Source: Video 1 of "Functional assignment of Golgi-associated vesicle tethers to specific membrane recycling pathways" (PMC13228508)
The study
The authors ask which vesicle tethers serve which membrane recycling pathways at the Golgi of Saccharomyces cerevisiae. Yeast Golgi cisternae are not stacked, so single ones can be followed by fluorescence microscopy. One method is kinetic mapping: two resident Golgi proteins are tagged and individual cisternae are tracked over time.

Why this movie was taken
It is a representative example of kinetic mapping of the golgin tether Imh1 against Kex2, a transmembrane protein of the trans-Golgi network. Live, untreated cells express Kex2-GFP (green) and HaloTag-Imh1 labelled with a far-red dye (presumably the red channel; the movie caption does not state the colours). Tagged Imh1 is a second copy; untagged Imh1 is also present. Coloured spots are labelled Golgi structures; the grey image shows cell outlines. Each frame is an average projection of a confocal z-stack, 2 s apart. Upper panel: complete projection. Lower panel: same field, edited to show only the tracked cisterna. The clock (min:s) starts when that cisterna first became detectable. No scale bar is visible in the supplied frames.

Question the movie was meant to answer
When is each of the two proteins present on a single cisterna, relative to the other?

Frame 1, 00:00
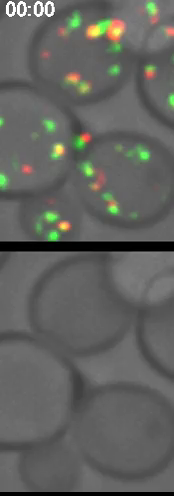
Each of these yeast cells holds many separate Golgi cisternae, scattered through the cytoplasm and each maturing on its own. In other work, a cisterna begins with early Golgi proteins, then becomes trans-Golgi network as recycling vesicles deliver later residents such as Kex2, a transmembrane protease that processes secretory cargo. It finally breaks up into carriers, while Kex2 is returned in vesicles to younger cisternae. Imh1 is a peripheral golgin: its GRIP domain binds the GTPase Arl1 on late Golgi membrane, and its long coiled coil is thought to capture incoming vesicles. A tether can capture vesicles for a cisterna only while present on it, so the order in which Imh1 and Kex2 arrive and leave limits which recycling pathway Imh1 could serve.

The cells are at an unsynchronised steady state. Some structures carry Kex2 with little Imh1, some carry both, and a few, including a faint arc in the lower right cell, carry mostly Imh1. These probably represent different ages of cisterna, although some Kex2-only spots could be endosomes and the projection can overlay separate structures. One snapshot cannot give the order. The isolated cisterna is not yet discernible at its nominal start, so neither protein has accumulated on it appreciably.

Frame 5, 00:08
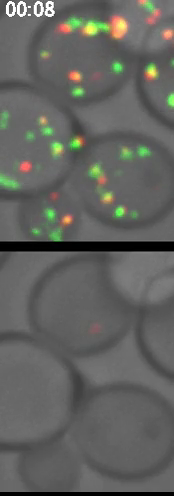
The tracked cisterna in the upper cell is starting to recruit Imh1 before it holds detectable Kex2. A weak, fluctuating Imh1 signal is visible from 00:04 and is still faint at 00:08, with no clear Kex2 alongside it. The two proteins reach membrane by different routes. Imh1 can bind directly from the cytosol once enough active Arl1 is present, whereas Kex2, being transmembrane, must be delivered by vesicles or other membrane. The simplest reading is that Arl1 is switching on here and the tether is being installed before most Kex2 returns. That order would allow Imh1 to help capture Kex2 carriers, but doesn't show that it does. Kex2 below the detection limit is still possible.

In the same cell, a small peripheral spot that carried mostly Imh1 shows Kex2 signal by 00:08. This fits the same order, although a separate Kex2 structure moving into overlap would look similar.

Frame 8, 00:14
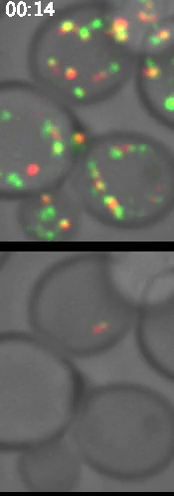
The tracked cisterna is now acquiring Kex2 on membrane that already carried Imh1, so it is beginning to gain a transmembrane trans-Golgi resident. Imh1 strengthens at 00:10 with a trace of Kex2 at one edge. Weak Kex2 dominates at 00:12, and by 00:14 both are present, with Imh1 still the stronger signal. Kex2 was probably brought by recycling vesicles too small or dim to see here. The 6-8 s lead supports Imh1 being in place as Kex2 starts to return, but does not show that it captures those carriers. The near-loss of Imh1 at 00:12 reverses within one frame, so it is weak evidence for release. The two signals are slightly offset, which could reflect movement between scans or separate membrane domains.

In the small lower cell, probably a bud, one Imh1-dominated spot has carried some Kex2 from the start and another shows it only at 00:14, so neither yet demonstrates a lasting gain. The bright Imh1 spot in the left cell remains without obvious Kex2. It could be awaiting Kex2 or have already lost it, so Imh1 alone does not reveal a cisterna's age.

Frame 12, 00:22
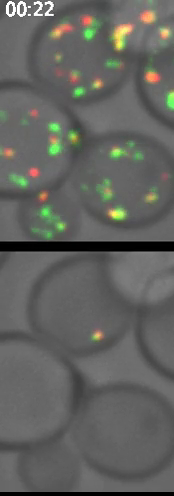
The tracked cisterna has moved from mostly Imh1 to carrying both proteins, so the tether now sits on membrane that is accumulating Kex2. Imh1 still dominates at 00:16, both signals are weak at 00:18, and by 00:20 they largely overlap, with Kex2 much clearer than at 00:14. Imh1 remains at 00:22, so Kex2 arrival has not displaced it. Arl1 is probably still active here while Kex2-bearing carriers keep fusing, which leaves Imh1 in place to capture some of them; capture itself is not visible. Because Imh1 dims sharply at 00:18 and recovers by 00:20, movement or scan sampling explains that dip better than release. The slight offset of the two proteins at 00:22 could likewise be motion or membrane domains.

The left cell's bright Imh1 spot still lacks obvious Kex2. It has carried the tether alone for over 20 s, already longer than the lead seen on the tracked cisterna, so its stage remains unclear. In the probable bud, the edge spot loses much of its Imh1 by 00:22 while keeping Kex2, but its balance fluctuates from frame to frame.

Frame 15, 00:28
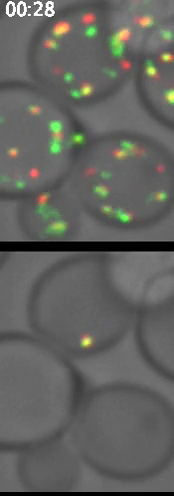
The tracked cisterna now carries substantial amounts of both proteins, so it has reached a stage where Imh1 and Kex2 coexist on trans-Golgi membrane. Their balance still swings, with Kex2 prominent at 00:24 and Imh1 at 00:26, but by 00:28 both are bright and largely overlap. Kex2 has therefore kept building up since 00:20 without a lasting loss of Imh1. Arl1 probably remains active while more Kex2 is delivered, so the tether's residence spans at least part of Kex2's return rather than only preceding it. The 00:26 dip in Kex2 reverses within 2 s, too fast for convincing export and re-delivery; motion or scan sampling is likelier.

The cisterna has come alongside a Kex2-rich structure near the cell edge, but the two remain distinct, so there is no sign that it gained Kex2 by fusing with it.

In the left cell, a dim, mostly Imh1 spot in the upper part gains Kex2 from 00:24 and keeps some through 00:28, supporting the same order. The bright Imh1 spot lower down still lacks obvious Kex2.

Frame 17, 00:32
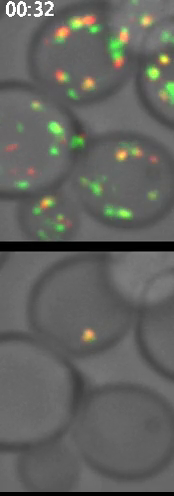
The tracked cisterna stays in its shared stage, holding Imh1 and Kex2 together with no lasting loss of either. Imh1 is still accumulating, reaching its strongest level so far at 00:30, while Kex2 holds at a moderate level. The two signals overlap more closely than at 00:22-00:24, so the offsets seen then were probably motion between scans rather than stable membrane domains. Arl1 is probably still holding Imh1 on the membrane, so the tether could still capture carriers here.

The neighbouring Kex2-rich structure touches the cisterna at 00:30 but is clearly separate by 00:32, which strengthens the case against fusion between them.

In the left cell, the upper spot shifts further toward Kex2, while the bright Imh1 spot fades across both steps without ever gaining obvious Kex2. It has shown the tether alone for about 30 s. It may be releasing Imh1 without having become a Kex2-bearing cisterna, or be drifting out of the sampled volume; the movie cannot tell.

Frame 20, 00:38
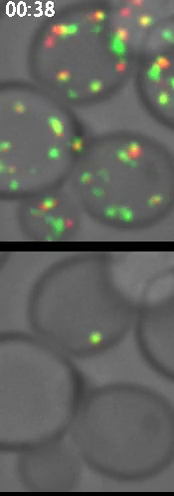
The tracked cisterna shifts from Imh1-rich toward Kex2-rich as Kex2 delivery continues. Imh1 is at its strongest so far at 00:34, with a rim extending beyond the overlap. It then halves by 00:36 and is down to about a third by 00:38, while Kex2 rises by roughly half and holds. More Kex2 fusing in while the tether declines would explain this, since Imh1 can drop straight into the cytosol when Arl1 hydrolyses GTP, whereas Kex2 spans the membrane and must wait for carriers. But equally sharp Imh1 dips at 00:12 and 00:18 reversed within one frame, so two low frames do not establish release. The Kex2 gain is the firmer change, because it continues the build-up since 00:20.

In the lower right cell, a mixed spot at the cell edge also becomes Kex2-dominated by 00:38, though an adjacent Kex2-rich structure confuses its early frames.

In the left cell, the upper spot swings back toward Imh1 at 00:34, so its earlier Kex2 gain was probably flicker. The fading Imh1 spots there can no longer be followed confidently, so their stage remains unresolved.

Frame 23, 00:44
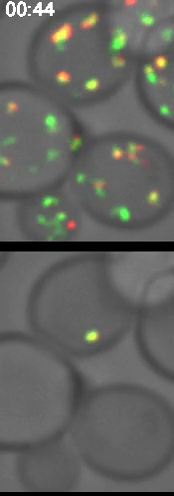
The tracked cisterna is still in its shared stage, and its Kex2 content keeps climbing. Imh1 returns at 00:40, slightly offset from Kex2. Both are bright and largely overlapping at 00:42, when Kex2 is at its highest so far, and by 00:44 the balance leans modestly toward Kex2. Imh1 recovers only to part of its 00:34 level, so the tether has probably passed its maximum while Kex2 is still arriving. Arl1 is probably still active enough to hold Imh1 on membrane now rich in Kex2. Rapid rebinding could explain the return after 00:38, but motion or scan sampling explains that brief dip more simply.

Another cisterna does appear to be losing the tether first. In the lower right cell, the mixed spot at the cell edge regains a little Imh1 at 00:40 but is essentially Kex2-only at 00:42 and 00:44. This fits Imh1 dropping into the cytosol while the transmembrane protease awaits carriers. If so, Imh1-dependent capture would end before Kex2 leaves. In the left cell, Imh1 also vanishes from a bright Kex2-rich spot by 00:42, but a separate Imh1 spot lay beside it at 00:34, so that change may only be overlap ending.

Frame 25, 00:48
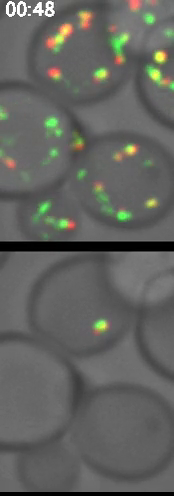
The tracked cisterna remains in its shared stage, now leaning toward Kex2 in three consecutive frames. Kex2 has risen to a high level and is no longer climbing steeply, while Imh1 holds at roughly 60% of its 00:34 maximum. Imh1 still overlaps much of the Kex2 at 00:46, and by 00:48 some of it sits at the edge while one side is mainly Kex2. Tether release could be beginning, but total Imh1 has not fallen since 00:44 and the cisterna is moving, so motion between scans could produce the offset. Substantial Imh1 remains, so capture is still possible.

In the lower right cell, the Kex2-only spot at the cell edge keeps its Kex2 through 00:48 with almost no Imh1, even though Imh1-bearing structures crowd near it. Its tether loss therefore looks lasting, which supports the tether leaving first. The bright upper structures there exchange positions and mix too closely for a change in their balance to reveal an order.

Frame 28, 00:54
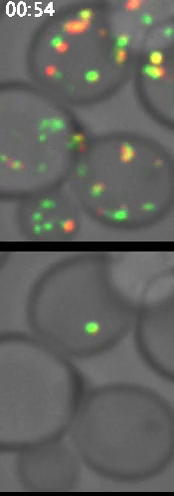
The tracked cisterna is probably now losing its Imh1 while keeping its Kex2. Imh1 is concentrated toward one edge at 00:50, lies within the Kex2 signal at 00:52, and is only a small contribution by 00:54, about a quarter of its 00:34 maximum, while Kex2 stays bright and compact. Total Imh1 steps down at 00:50 and again at 00:54 with no rebound between, so tether release is more convincing than at 00:38, though not complete. Declining active Arl1 would let Imh1 fall back into the cytosol, while transmembrane Kex2 remains until carriers remove it. Any Imh1-dependent capture here should therefore be waning before Kex2 leaves.

In the lower right cell, an isolated mixed spot near the far edge loses nearly all its Imh1 between 00:48 and 00:50 and stays Kex2-only through 00:54, independently supporting this order. The Kex2-rich spot at the cell's lower edge likewise remains almost free of Imh1.

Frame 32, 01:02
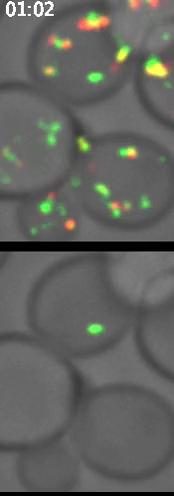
The tracked cisterna has now lost almost all its Imh1 and entered a stage in which only Kex2 is clear. The small Imh1 contribution left at 00:54 drops abruptly by 00:56, and only traces near the detection limit appear at 00:58 and 01:02, a few per cent of the earlier maximum, so unlike the dip at 00:38 this loss is sustained. Kex2 is at its highest level around 00:58, which argues against the cisterna simply leaving the imaged volume. Imh1 was therefore clearly present for about 50 s, arriving roughly 6-8 s before Kex2 and leaving while Kex2 was at its most abundant. Arl1 has probably been inactivated, letting the tether return to the cytosol, while the transmembrane protease has yet to be exported. Imh1-dependent capture should now be nearly over here, though trace or untagged Imh1 could persist unseen.

Other cisternae in the same cell are at different ages. An Imh1-rich spot near its left edge takes on more Kex2 by 01:00-01:02, fitting Imh1-first arrival, although an adjacent Kex2 structure may simply have moved into overlap.

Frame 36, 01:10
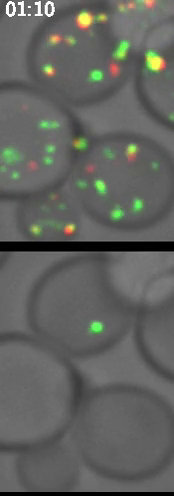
The tracked cisterna stays in its Kex2-only stage, so Imh1 release now looks lasting: no clear Imh1 has returned for about 14 s. Kex2 remains close to its maximum while the cisterna goes from nearly twice as long as wide at 01:04 to almost round by 01:10, with no obvious breakup or large-scale export yet. The rounding is more likely reorientation than loss of membrane, because little Kex2 is lost with it. With Arl1 probably inactive, this membrane still holds Kex2 for carriers to remove, but has little tagged Imh1 to catch new ones.

An Imh1-rich spot without obvious Kex2 is distinct beside it by 01:10. It is separate, so it is not tether rebinding, and could be a younger cisterna recruiting Imh1. In the lower right cell, a faint Imh1 spot persists without Kex2, while two mixed structures look mainly Kex2 at 01:10, though their balance flickers too much to count as tether loss.

The left-edge spot in the upper cell swings toward Imh1 for one frame at 01:04, then holds both proteins in roughly equal amounts through 01:10. Kex2 has therefore stayed on membrane that carried mostly Imh1 before 01:00, which supports the tether-first order.

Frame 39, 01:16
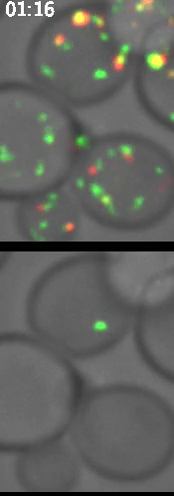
The tracked cisterna stays in its Kex2-only stage, now about 20 s after its last clear Imh1, so tether loss and Kex2 export are well separated in time here. Kex2 stays bright but totals about a fifth less than around 01:00. That could be the start of carrier removal, yet Kex2 signal across the whole field is lower too, so most of the drop need not come from this cisterna. It is oval again, so the rounding seen at 01:10 was probably reorientation.

Its Imh1-rich neighbour shows overlapping Kex2 at 01:14 and 01:16. This fits Imh1-first arrival, but Kex2-rich structures were already beside it and may simply overlap. Across the same cell, the left-edge spot loses nearly all its Imh1 between 01:10 and 01:12 and keeps faint Kex2 through 01:16. It has now passed from mostly Imh1, through both, to Kex2 alone, the same sequence as the tracked cisterna, although neighbours touch it at times.

In the lower right cell, Imh1 reappears at 01:12 in two structures that looked mainly Kex2 at 01:10, so their stage is unresolved. The faint Imh1 spot there strengthens without clearly gaining Kex2, perhaps because more active Arl1 is recruiting tether.

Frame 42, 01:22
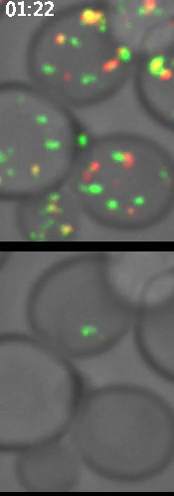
The tracked cisterna has begun to lose Kex2, roughly 25 s after its last clear Imh1. Its total Kex2 falls in each frame, to roughly four fifths, two thirds and then half of its level around 01:00, a much larger drop than in the field as a whole. It looks bright and slightly more compact at 01:18-01:20, then dim and uneven with a short extension at 01:22, still without clear Imh1. Kex2 leaving in recycling carriers, or the cisterna beginning to break up, would explain this. Reorientation or motion between scans could account for the stretched shape, but less easily for a steady fall.

The Imh1-rich neighbour separates from the Kex2 structure beside it and remains mostly Imh1, so the overlap seen at 01:16 was largely a separate structure. Elsewhere in that cell, a faint Imh1 spot without Kex2 can be seen, possibly a younger cisterna where Arl1 is switching on.

In the probable bud, the isolated spot at its edge, Imh1-dominated for the previous 30 s, gains Kex2 at 01:18 and keeps it through 01:22, fitting tether-first arrival. A left-cell Kex2 spot flickers toward Imh1, a reminder that single-frame balances are unreliable.

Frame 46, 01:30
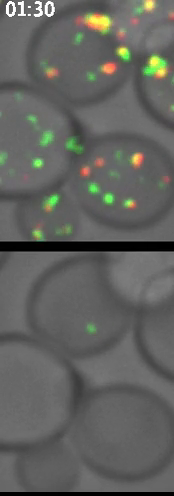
The tracked cisterna is in net Kex2 loss now, some 30 s after Imh1 departed, though the decline is uneven. Kex2 is weak and stretched at 01:24, compact and bright again at 01:26, elongated at 01:28, then a small, dimmer spot at 01:30. Even at 01:26 its total is little more than half the level around 01:00, so compacting restores the brightness of the spot but not the lost Kex2; by 01:30 about a quarter remains. This fits carriers withdrawing Kex2 from a terminal cisterna, but export itself is not visible. Imh1 does not return, so this late phase proceeds without detectable tagged tether.

In the probable bud, the edge spot that gained Kex2 at 01:18 holds both proteins at 01:24, then has lost most of its Imh1 by 01:28 while Kex2 remains, giving it the same sequence as the tracked cisterna. In the lower right cell, a large Imh1-rich structure gains overlapping Kex2 by 01:30, while the Kex2 structure beside it separates and fades. That could be tether-first arrival, although transfer or overlap from this neighbour remains possible. In the left cell, a mixed spot shifts from both proteins at 01:26 to Kex2 alone by 01:30, fitting tether-first loss, but it flickered earlier.

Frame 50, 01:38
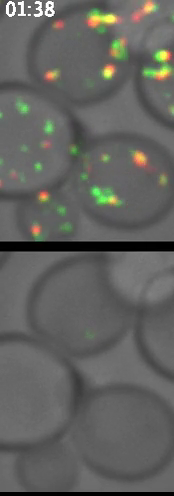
The tracked cisterna has now lost nearly all its detectable Kex2, about 40 s after Imh1 departed. Kex2 is faint at 01:32, returns as a small compact spot at 01:34, then is barely visible at both 01:36 and 01:38, confirming the decline suspected at 01:30. Other Kex2 structures stay bright, so bleaching is an unlikely cause. Carriers have probably withdrawn Kex2 as the cisterna reaches its end, although partial exit from the imaged volume or unseen breakup could contribute. Imh1 remains absent, so its residence began before Kex2's and ended well before Kex2 was gone.

The nearby Imh1-rich cisterna carries clear Kex2 at 01:38 while separate from other Kex2 structures, better support for tether-first arrival despite its swing back to Imh1 at 01:36. Nothing shows that this Kex2 came from the tracked cisterna. In the lower right cell, a faint Imh1 spot near the far edge becomes mixed by 01:38, but the large structure there swings back toward Imh1, weakening the Kex2 gain I reported at 01:30.

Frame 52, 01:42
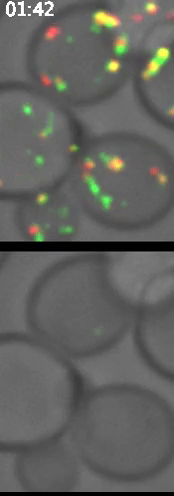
The tracked cisterna is at the very end of its Kex2 stage, with only a trace left and no Imh1. Kex2 is nearly undetectable at 01:40 and faint at 01:42, a difference within flicker, so a small residue persists rather than Kex2 returning. Carriers have probably removed most of it, and what remains could be a shrinking terminal cisterna or a fragment; the two cannot be told apart here. Tagged tether has now been absent for over 45 s.

Its Imh1-rich neighbour goes from separate Imh1 and mixed regions at 01:38 to closely overlapping proteins by 01:42, strengthening the case that it is gaining Kex2 on membrane that already carried the tether. On the far side of that cell, an Imh1 spot brightens with no overlapping Kex2, probably a younger cisterna where active Arl1 is recruiting more tether. A mixed spot below it resolves into an Imh1 spot and a mainly Kex2 structure, so its apparent co-residence was largely overlap.

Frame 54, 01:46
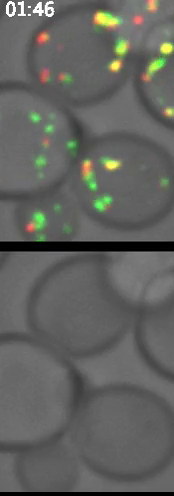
The tracked cisterna has finished its detectable life as trans-Golgi network: the Kex2 residue is barely visible at 01:44 and gone at 01:46, with no return of Imh1. Kex2 was therefore present for about 90 s, from roughly 00:12, while Imh1 was present for about 50 s, from 00:04 to 00:54. They overlapped for some 40 s, then Kex2 outlasted the tether by about 50 s. Imh1 could thus help capture carriers early in this cisterna's Kex2 stage, but probably not late. Whether Kex2 carriers are its cargo is not shown.

Its neighbour keeps both proteins together, as expected for a younger cisterna in the shared stage. In the same cell, the Imh1 spot at the upper left edge shows a first hint of Kex2 by 01:46, which needs later frames.

In the probable bud, a mixed spot becomes mainly Kex2 over both steps, fitting tether-first loss, though it joins other Kex2 structures.

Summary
Yeast trans-Golgi cisternae exchange their components as they age. Imh1, a peripheral tether, is known to bind from the cytosol through active Arl1 (PMC10908827), whereas transmembrane Kex2 must arrive and leave by membrane traffic. In the tracked cisterna, Imh1 appeared faintly at 00:04, a trace of Kex2 at 00:10 and clearer Kex2 at 00:12-00:14. Both built up together at first, but they peaked at different times: Imh1 at about 00:30-00:34, Kex2 on a plateau from about 00:46 to 01:06. Much of the Kex2 therefore accumulated while Imh1 was already declining, with a sharp Imh1 dip at 00:38 that partly reversed. Imh1 was down to traces from 00:56, probably because Arl1 was inactivated, which this movie does not report. Kex2 began a clear decline by about 01:18, was near half by 01:22, barely visible by 01:36 and gone at 01:46, probably withdrawn in carriers that were not resolved. Imh1 was clearly present for about 50 s and Kex2 for about 90 s. Other cisternae were at mixed stages, as expected for unsynchronised maturation. Many were too crowded to follow, but two showed the whole sequence, from mostly Imh1 through both to mainly Kex2: an isolated spot at the edge of the probable bud (00:44-01:32) and, less cleanly, one at the upper cell's left edge (00:50-01:28). The tracked cisterna's neighbour passed from Imh1 alone at 01:10 to both by 01:42.

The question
Imh1 arrived first, by roughly 6-8 s, overlapped Kex2 for about 40 s, then left about 50 s before Kex2 disappeared. Compared at half of each protein's maximum, Imh1 led by about 14 s on the way up and 34 s on the way down, approximate because the brightest signals saturate the display. This assumes the presumed channel assignment. The movie answers clearly for this cisterna: Imh1 alone at 00:04-00:08, both at 00:14-00:54 (00:28 and 00:42 are best), essentially Kex2 alone from 00:56 to about 01:44, neither at 01:46. First detection spans only a few dim frames and could depend on label sensitivity, so departure order is firmer; the later peak of Kex2 supports the arrival order too. Other work agrees: Imh1 peaks almost together with Sys1 (PMC10950332), and Sys1 typically begins to arrive about 20 s before Kex2 (PMC12458367). A few cisternae cannot establish typical timing. The order allows Imh1 to capture carriers while Kex2 is accumulating, but shows neither capture nor its cargo.

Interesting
1. The cisterna kept Kex2 for about 50 s with no more than traces of Imh1. In other work Kex2 recycles late through the clathrin adaptors AP-1 and Ent5 (PMC12458367), so it may simply await export; late incoming traffic, if any, may use other tethers. The interval is well supported here; its meaning is a guess. Mapping Arl1, other golgins and these adaptors against Kex2 would test this.

2. Kex2 declined unevenly, with stretched shapes at 01:22-01:28, a compact spot at 01:26 holding little more than half the earlier Kex2, and a small residue to 01:44. The net loss is well supported. Whether membrane leaves in large pieces or by terminal breakup is uncertain, because motion during scanning could stretch the signal. Faster imaging, and adaptor mutants that block Kex2 export, would help.

3. The left cell differs from its neighbours. One bright spot there carried Imh1 without detectable Kex2 for over 30 s and vanished by 00:34, and later the cell shows many Kex2 structures but little Imh1 (01:22, 01:46). The first is an exception to the tracked sequence, unless that structure left the sampled volume. Arl1 activity or tagged Imh1 level may differ between cells, or some spots may be endosomes. My confidence is low to moderate, with one cell and chance staging possible. Whole-cell Imh1 quantification, an endosomal marker and an Arl1 reporter across many cells would separate these.

